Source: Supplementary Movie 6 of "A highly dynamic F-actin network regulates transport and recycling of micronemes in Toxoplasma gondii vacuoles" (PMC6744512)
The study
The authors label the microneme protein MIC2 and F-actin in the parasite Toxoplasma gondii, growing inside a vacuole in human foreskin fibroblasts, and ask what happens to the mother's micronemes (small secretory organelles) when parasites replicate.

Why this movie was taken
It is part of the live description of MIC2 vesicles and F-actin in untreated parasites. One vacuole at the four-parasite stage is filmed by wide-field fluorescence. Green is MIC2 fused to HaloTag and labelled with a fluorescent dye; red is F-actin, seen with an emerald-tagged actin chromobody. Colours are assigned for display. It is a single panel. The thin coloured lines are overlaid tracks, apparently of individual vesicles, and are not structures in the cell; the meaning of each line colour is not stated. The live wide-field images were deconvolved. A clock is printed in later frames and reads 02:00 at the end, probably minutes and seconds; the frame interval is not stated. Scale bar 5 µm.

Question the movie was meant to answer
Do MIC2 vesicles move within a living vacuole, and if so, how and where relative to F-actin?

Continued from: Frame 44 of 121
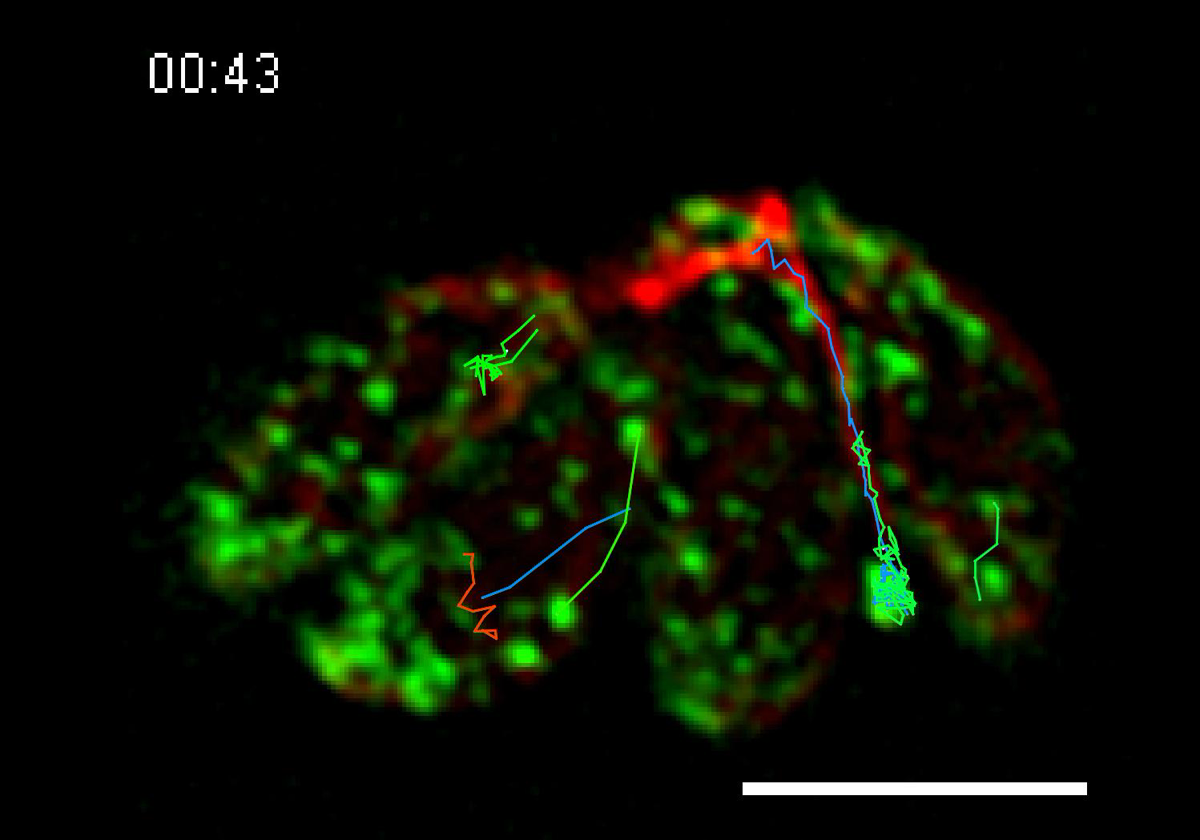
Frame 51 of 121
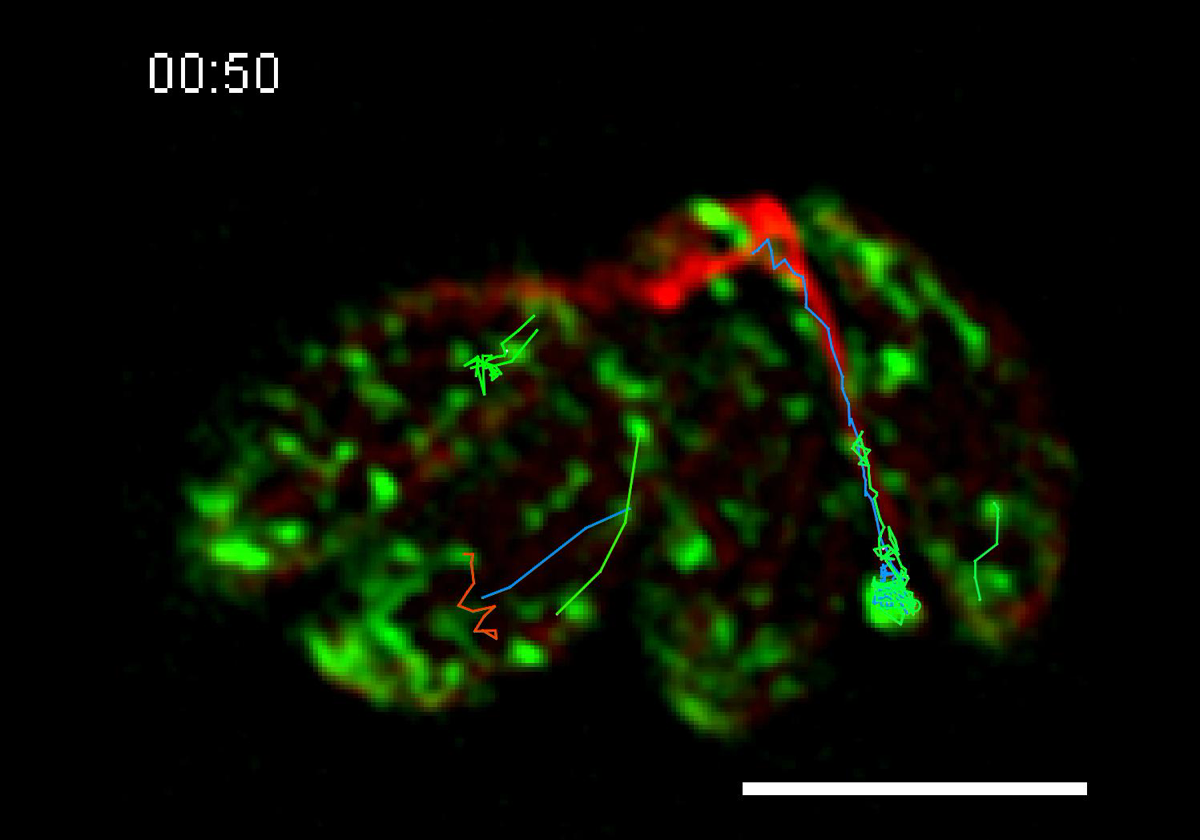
The MIC2 vesicle that arrived from the basal site is not held as firmly as I thought. From about 00:45 it dims and spreads, and its brightest part edges roughly 0.2 µm toward the parasite's outer side, while its neighbour stays compact and moves much less. Because the two now behave differently, my idea that one structure holds both is weakened; local loosening, or the vesicle drifting out of focus, would explain this. The basal punctum remains at the departure site, with no new run visible from it.

The curved actin band beside the leftmost parasite's tangle fades within a few seconds, supporting a short-lived filament array. A compact MIC2 spot at the basal end of that track at 00:48 steps about 0.4 µm toward the tangle by 00:49 and then stays near there, a short hop too brief to assign to a motor. By contrast, the long strand's thickened basal part merges with the bundle's peak and its front advances about half a micrometre, probably through filament assembly or bundling, yet MIC2 at its free end stays confined.

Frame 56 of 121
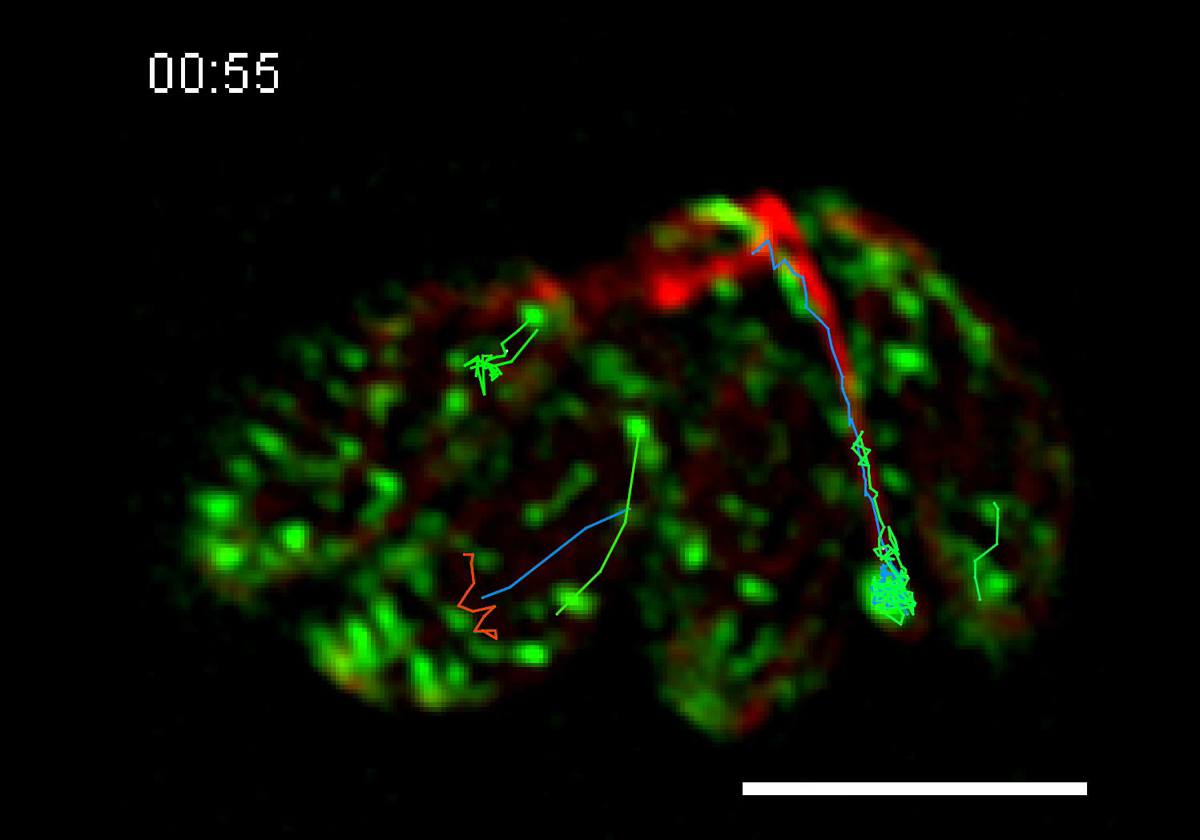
A MIC2 vesicle now sits in a compact spot at the basal end of the leftmost parasite's track, next to a small F-actin patch that brightens with it. Another compact spot lay about 0.5 µm away at 00:51–00:52 and faded at 00:53, and signal then gathered at the track's start from 00:54. The vesicle may have come from that neighbour or from another focal plane. It does not leave yet, but this could be where a tracked run begins.

The second parasite's vesicle that ran from the basal site becomes compact again by 00:54, near its stopping point. I should therefore soften my claim that its hold was loosening; a brief focus change fits better. The punctum at its departure site remains bright, so that cluster persists. The apical MIC2 store nearby resolves into elongated elements pointing toward the pole, as expected of rod-shaped micronemes, though sharper focus may have revealed them.

The long strand's thick actin keeps extending toward the free end. MIC2 lies along its basal flank without clear progress, and one small punctum sits still on the thinner actin just ahead of the thick part.

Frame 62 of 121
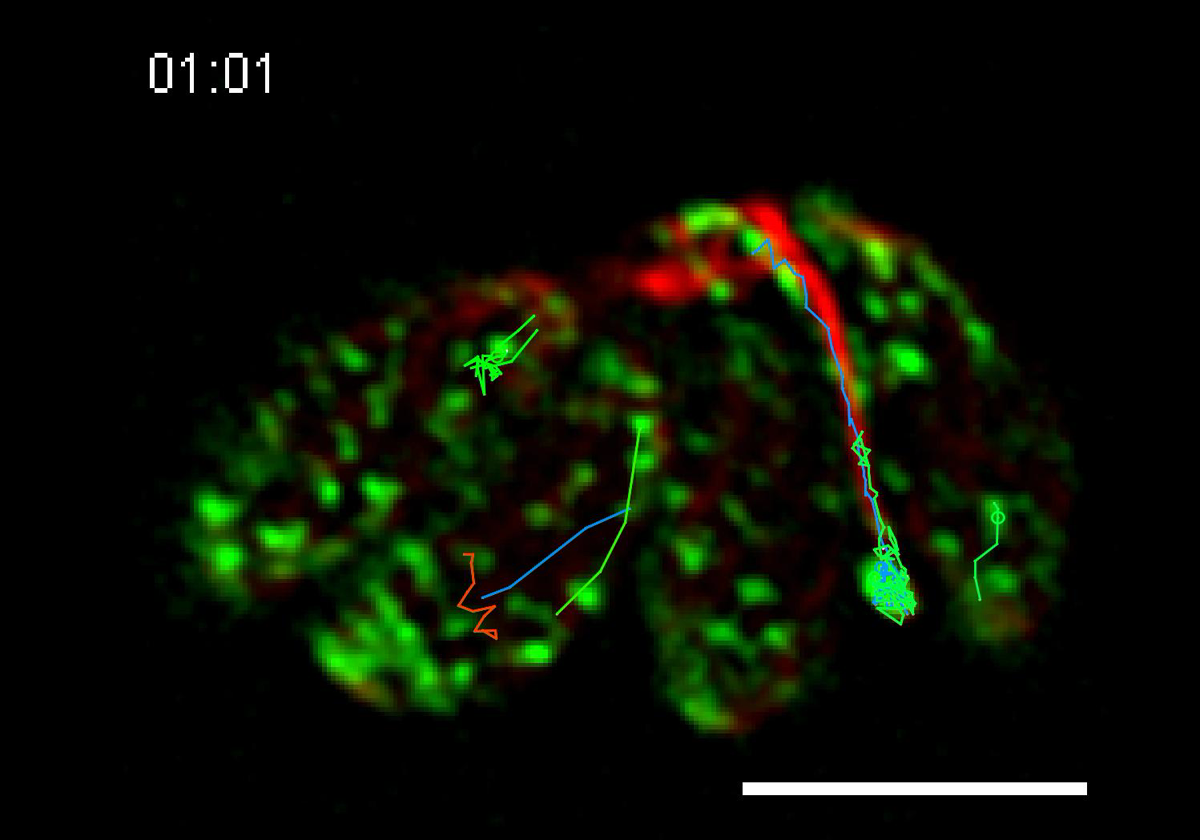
The MIC2 vesicle beside the leftmost parasite's basal actin patch does depart, confirming that a tracked run begins there. Between 00:55 and 00:57 it travels about 0.6 µm inward to the track tangle, away from the residual-body side, then stays close to that position through 01:01. Its bright spot leaves the patch while the actin remains, suggesting release from that site followed by renewed confinement.

In the rightmost parasite, a marker heads the opposite way, about 1.2 µm basally from 00:57 to 01:01, but it ends on a MIC2 punctum that sat there throughout, and no separate vesicle can be followed along the path. I do not count it as a secure run. In the second parasite, the vesicle that had stopped slips back basally by about 0.4 µm by 00:57, then partly returns, so its hold allows some slack.

On the long strand, the small punctum ahead of the thick actin moves about 0.7 µm basally, at roughly 0.1 µm/s, until it overlaps MIC2 already beside the strand. This is the first basal movement visible on that actin. Meanwhile the thick part extends a little farther toward the free end, and the basal loop opens, then condenses into a compact patch.

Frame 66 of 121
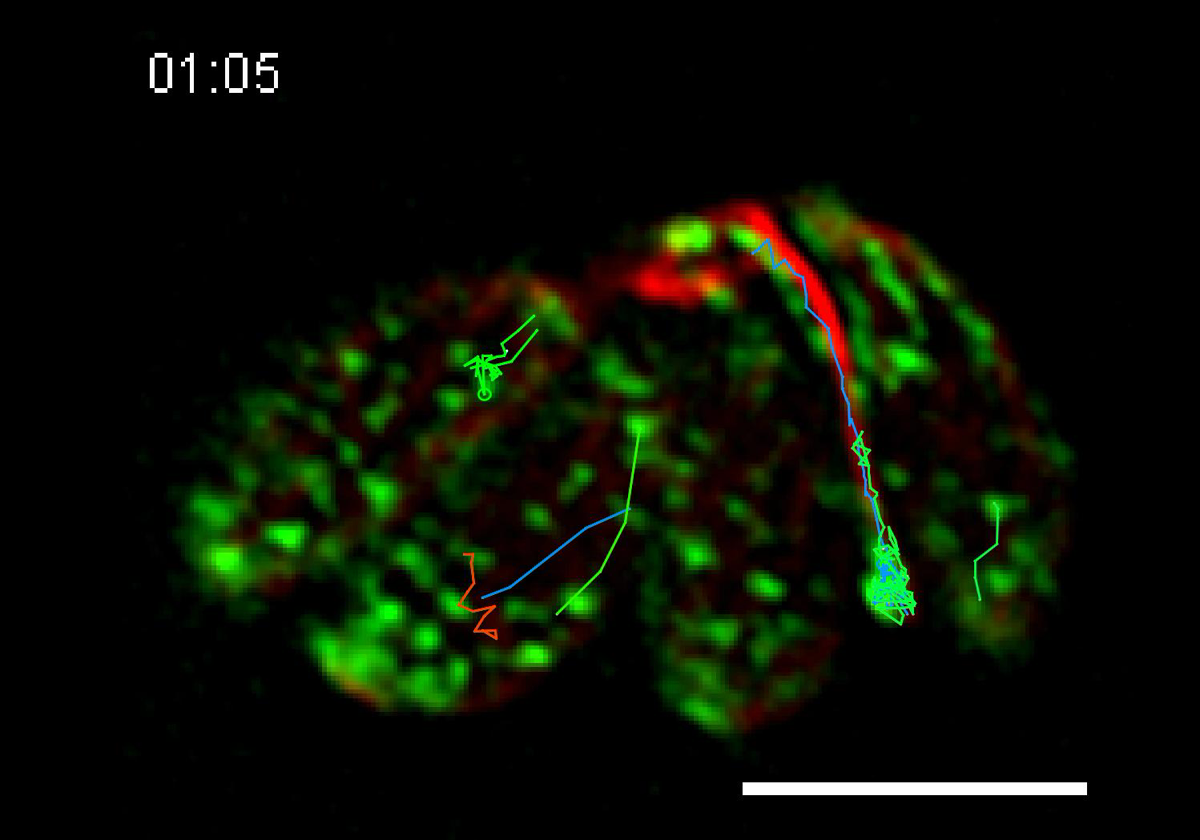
A small MIC2 punctum now separates from the cluster at the long strand's free end and sits on the actin about 1 µm toward the basal side, from roughly 01:01 to 01:04. The cluster is therefore not sealed: a minor part can leave along the strand while most stays confined. By 01:05 the signal between the two is drawn out, so the punctum may be slipping back or still be linked to the cluster.

The leftmost parasite's MIC2 vesicle stays within the track tangle through 01:04, then its marker steps about 0.55 µm farther from the basal side by 01:05. Such a jump could be brief motor engagement, escape from a local cage or the tracking picking up a neighbour, since the vesicle is now faint. A faint actin band runs close to the new position without showing attachment. In the rightmost parasite, the marker ends by 01:03 on its stationary punctum.

At the basal bundle, MIC2 condenses from an arc into a bright, compact spot overlapping actin, consistent with vesicles gathering near the probable residual body. Beside the strand, the rightmost parasite's puncta resolve into streaks along its long axis, perhaps aligned micronemes, although changing focus could do this. The second parasite's basal punctum holds.

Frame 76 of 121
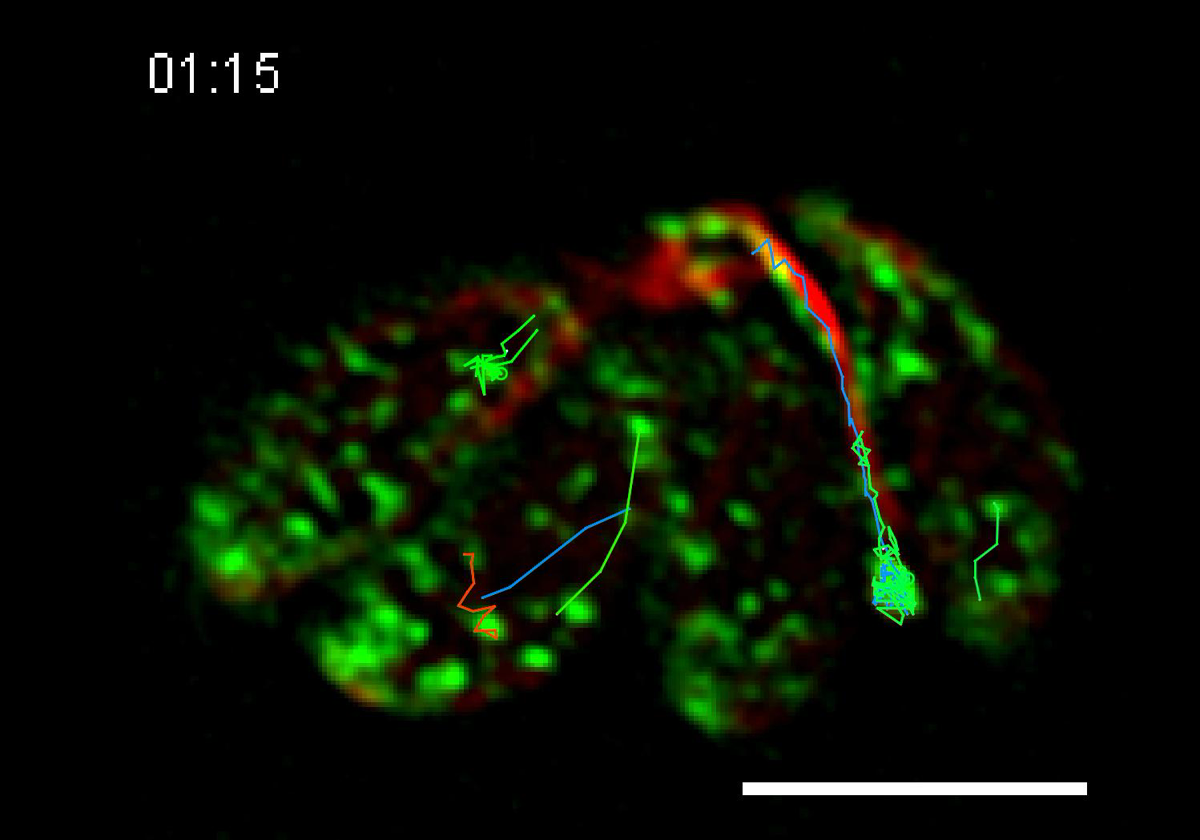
The leftmost parasite's tracked MIC2 vesicle stays confined: its marker returns at once from the 0.55 µm hop to the tangle, leaving little net displacement by 01:15. That reversal favours caged movement, or a momentary tracking error, over the brief motor engagement I suggested. A faint actin band along this parasite's inner side becomes clearer from about 01:12 without carrying the vesicle away, so nearby actin alone does not predict transport.

At the probable residual body, the compact MIC2 cluster opens into a ring-like shape by 01:08, then spreads into separate spots along the bundle, while the actin patch turns more diffuse. The gathering was therefore short-lived, although refocusing could contribute. On the long strand, the punctum that left the free end hovers about 1 µm from the cluster, sliding back and forth and at times drawn out along the actin, before edging basally from about 01:13. Hovering on visible actin suggests weak or intermittent motor engagement. Most free-end MIC2 only jitters within its tangle.

In the second parasite, a MIC2 punctum appears at a track end near the apical store at 01:15, having arrived or come into focus; a tracked movement may begin there.

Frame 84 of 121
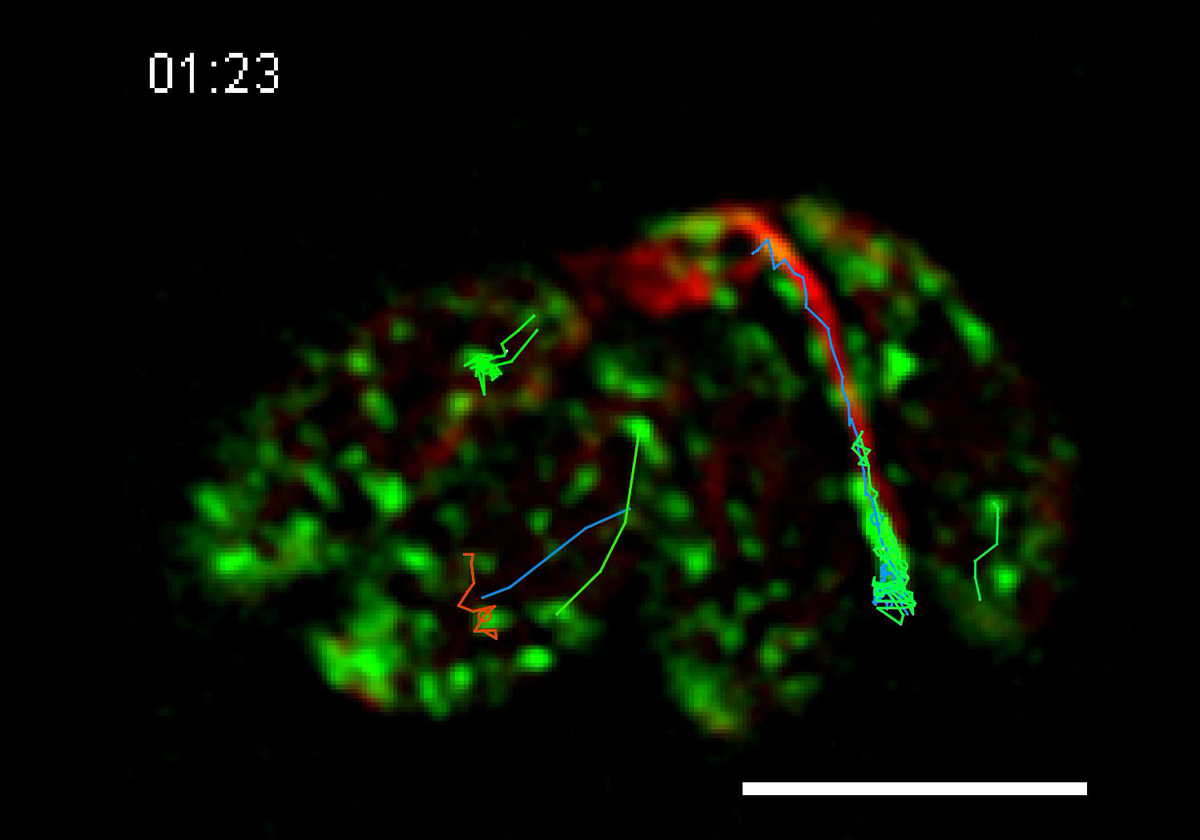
The MIC2 signal held at the free end of the long F-actin strand is now leaving its confinement and moving along the strand toward the basal bundle. It first creeps to the basal side of the track tangle, then from about 01:20 stretches up the strand, its leading edge advancing roughly 1 µm in all while the apical part of the tangle empties. That emptying favours real displacement over simple brightening. It moves at about 0.2–0.3 µm/s in the last few seconds, slower than the earlier apical runs. The elongated signal could be several vesicles in file, or one stretched or moving during exposure.

The small punctum that had been hovering ahead of it now runs too, about 1.5 µm basally by 01:23, fastest near 0.3 µm/s from 01:18, until it overlaps MIC2 already beside the strand. It goes first and farther, so the two cargoes move separately. Their alignment with visible actin makes myosin-driven transport plausible, though flow of the actin itself could also carry them.

The second parasite's basal punctum holds, and the vesicle that once ran from it blurs near its stopping point. The spot near its apical store jitters and dims without travelling. Faint lengthwise actin lines emerge in the third parasite, with no accompanying run.

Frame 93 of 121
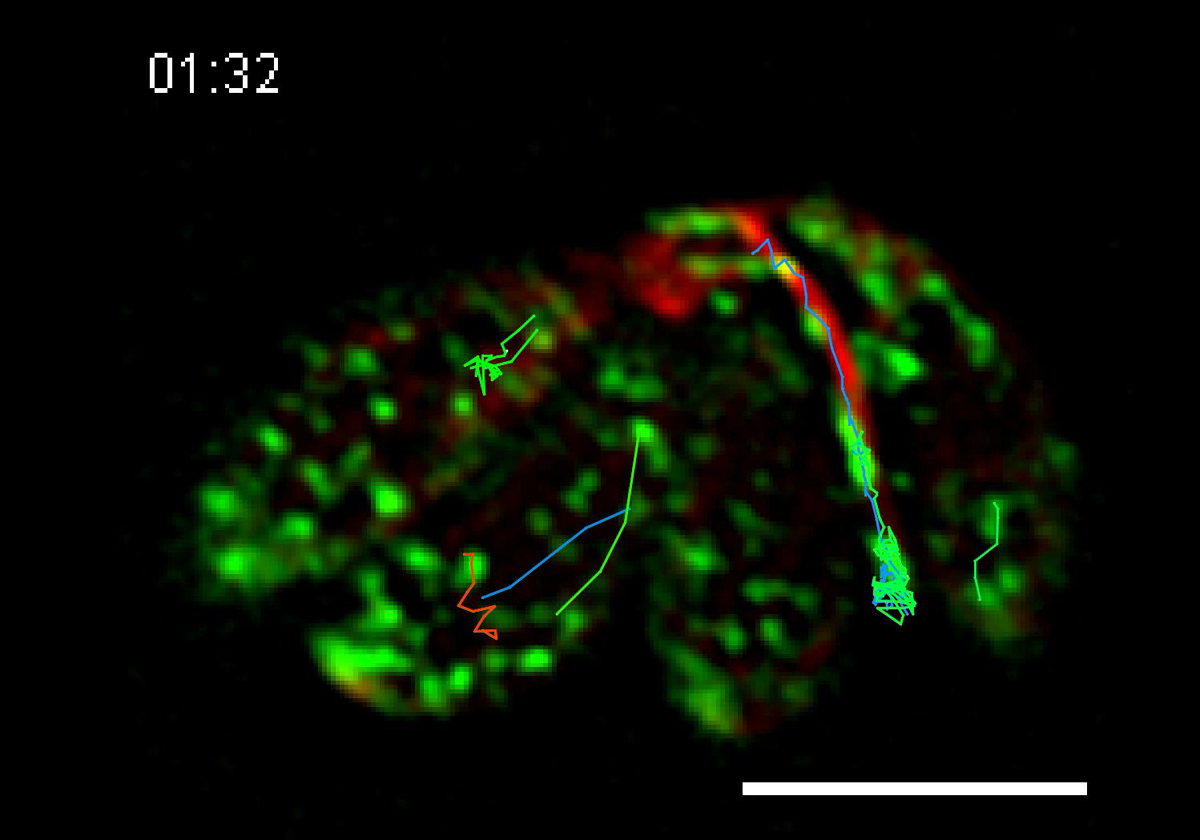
The long strand's MIC2 signal keeps moving toward the basal bundle, but as slow, uneven creep rather than a fast run. Its marker covers about 1 µm by 01:32, averaging 0.12 µm/s and nearly pausing between 01:24 and 01:29. The body of the signal also shifts: it shortens, and its trailing part leaves a gap near the tangle, which strengthens the case for real displacement. A myosin stepping intermittently against drag or a tether is plausible. The strand's part near the free end fades meanwhile, while the thick actin ahead of the signal ends less than a micrometre in front of it, so the vesicle could instead be carried by retracting actin.

In the second parasite, the marker beside the apical store moves about 0.9 µm away from it by 01:31, and a bright punctum is at the track's end by 01:31. A faint punctum lay near that end beforehand and another stays near the start, so I cannot be sure one vesicle made the whole trip. No distinct actin cable underlies this path. The leftmost parasite's marker steps out of its tangle at 01:24, back toward its basal start, then disappears. Apical stores and the second parasite's basal punctum persist, so movement remains selective.

